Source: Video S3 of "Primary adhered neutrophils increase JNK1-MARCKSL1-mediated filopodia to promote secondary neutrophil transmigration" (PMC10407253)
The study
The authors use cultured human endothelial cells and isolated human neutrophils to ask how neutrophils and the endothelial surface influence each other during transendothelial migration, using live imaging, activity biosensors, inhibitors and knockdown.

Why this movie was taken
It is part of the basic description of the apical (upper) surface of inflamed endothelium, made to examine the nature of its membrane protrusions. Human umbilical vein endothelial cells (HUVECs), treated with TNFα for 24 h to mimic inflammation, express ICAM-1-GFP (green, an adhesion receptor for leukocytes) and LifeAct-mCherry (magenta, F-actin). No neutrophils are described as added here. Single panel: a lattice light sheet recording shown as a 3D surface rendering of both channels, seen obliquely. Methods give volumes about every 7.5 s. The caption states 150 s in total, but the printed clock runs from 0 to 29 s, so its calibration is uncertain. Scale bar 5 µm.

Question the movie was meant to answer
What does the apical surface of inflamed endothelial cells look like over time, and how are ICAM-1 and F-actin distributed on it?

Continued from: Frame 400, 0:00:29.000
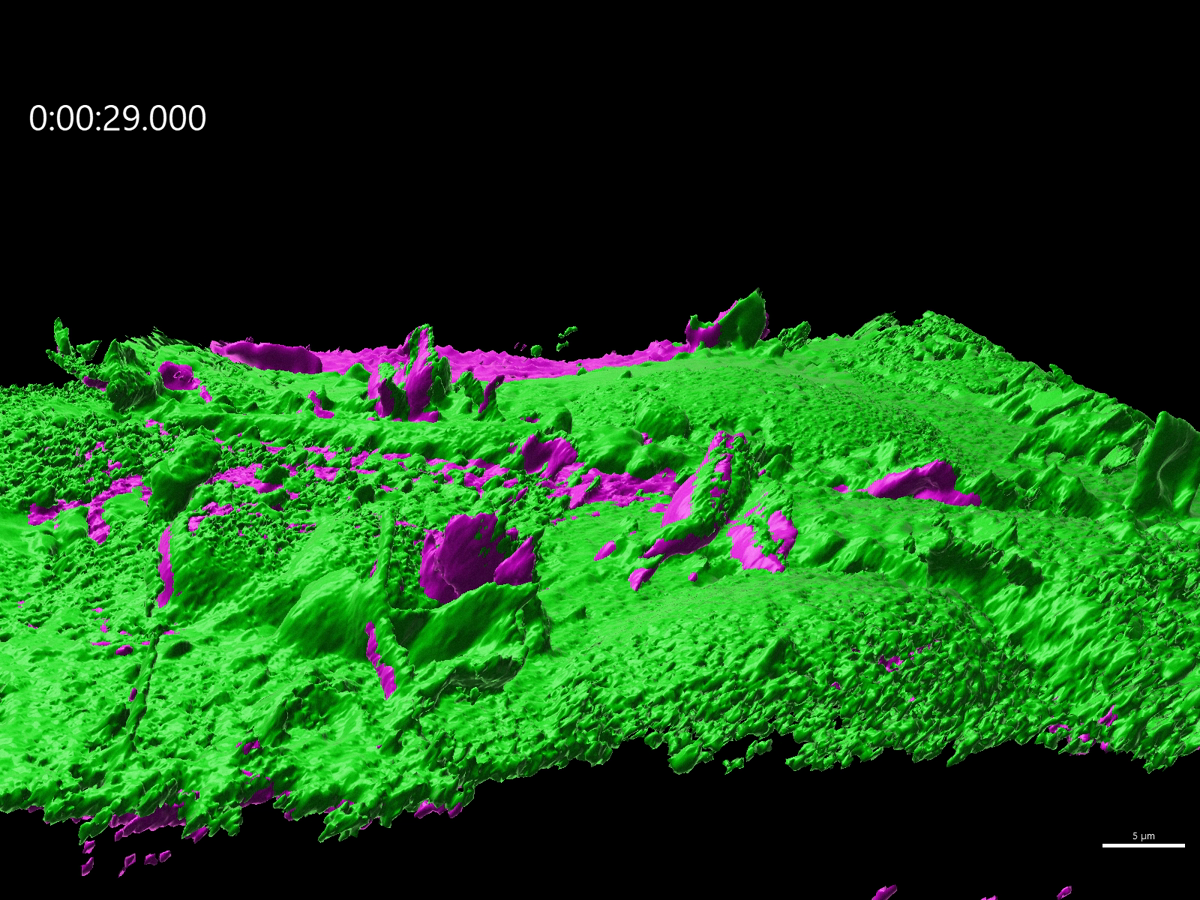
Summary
The TNFα-treated endothelium continually raises and dismantles protrusions on its apical membrane without visible neutrophil contact. Actin assembly probably lifts ICAM-1-bearing membrane into sheets and fingers; in other work, ICAM-1 binds actin and filamin mainly once clustered [PMC2893160], so here it may largely ride on that membrane. At 0:00.000, sheets, fingers and one F-actin ridge already stand on the cell. By 0:07.994, the foreground sheets have been replaced by an open pocket, after several rises and falls. Until about 0:20, most large foreground sheets carry ICAM-1 with little or no detectable LifeAct, whereas flank sheets, broad by 0:10.030, carry both. The rear ruffle outlasts many neighbours, then falls by 0:22.022, as the foreground ruffles become LifeAct-rich. A foreground ruffle more than 20 µm long persists through four volumes (ending at 0:27.037), collapses, and a new sheet rises nearby by 0:29.000. LifeAct is outermost on 3–4% of the surface at first, about 16% at 0:27.037 and 8–9% after the collapse. Most change occurs within one or two volumes. Each volume takes about 7.5 s by the Methods, or 5 s if the 30 volumes fill the captioned 150 s; the printed clock advances about 1 s per volume and cannot be real time. The cell body's broad contour and a patchy actin band persist, while its fine surface texture does not.

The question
The movie answers the descriptive question well. It shows an uneven, changing apical surface bearing fingers, ruffles and cup-like folds; the 0:00.000, 0:07.994, 0:15.989, 0:22.022 and 0:29.000 frames hold different protrusions on the same cell body. ICAM-1 covers nearly all the apical surface and most protrusions, including sheets whose outermost signal is LifeAct. Rendering each channel of the recording alone shows two classes: sheets with both markers (flank, late rear and late foreground) and sheets with ICAM-1 but no LifeAct above threshold (early foreground, early rear and far slope). The second class may hold sparse actin or belong to a cell with little LifeAct; it need not be actin-free. Thresholded surfaces cannot establish enrichment or molecular colocalisation. Without untreated cells, TNFα dependence is untested here, though in other work TNFα induces ICAM-1- and F-actin-positive apical protrusions on HUVECs without leukocytes [PMC4701507]. ICAM-1-GFP can itself induce dorsal filopodia [PMC2893160], so some may be added by expression. Turnover rates depend on the uncertain interval.

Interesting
1. Ruffles recur at the foreground and flank sites after collapse (0:06.032–0:07.994; 0:18.025–0:19.042). These sites may retain active Rac or folded membrane. In epithelial cells, collapsed dorsal folds unfurl again when Rac1 is reactivated [PMC8042924]. I am fairly confident of recurrence, not its cause. Map protrusion births against chance, with a Rac biosensor and Arp2/3 or formin inhibitors.

2. Cup-like ruffles form repeatedly (0:07.994, 0:17.007, 0:27.037), but none visibly closes. They may be abortive macropinocytic cups or simply curved ruffles. In macrophages, ruffling continues when PI3K inhibition blocks sealing [PMC8355319], so cups without uptake are plausible. Confidence in uptake is low. Add fluorescent 70 kDa dextran, image faster, and compare with and without EIPA.

3. Early foreground sheets show almost no LifeAct, yet late ones at the same site are filled with it (from about 0:21). Foreground actin assembly may have strengthened, or a cell with more LifeAct may have moved into the area. By contrast, the marker swap on one late ruffle (0:26.020–0:27.037) is not ICAM-1 loss, because ICAM-1 alone still spans that sheet. Label borders and membrane independently, and use phalloidin or a second actin probe. If actin content truly differs, neutrophil grip might vary between ruffles; add neutrophils to test this.

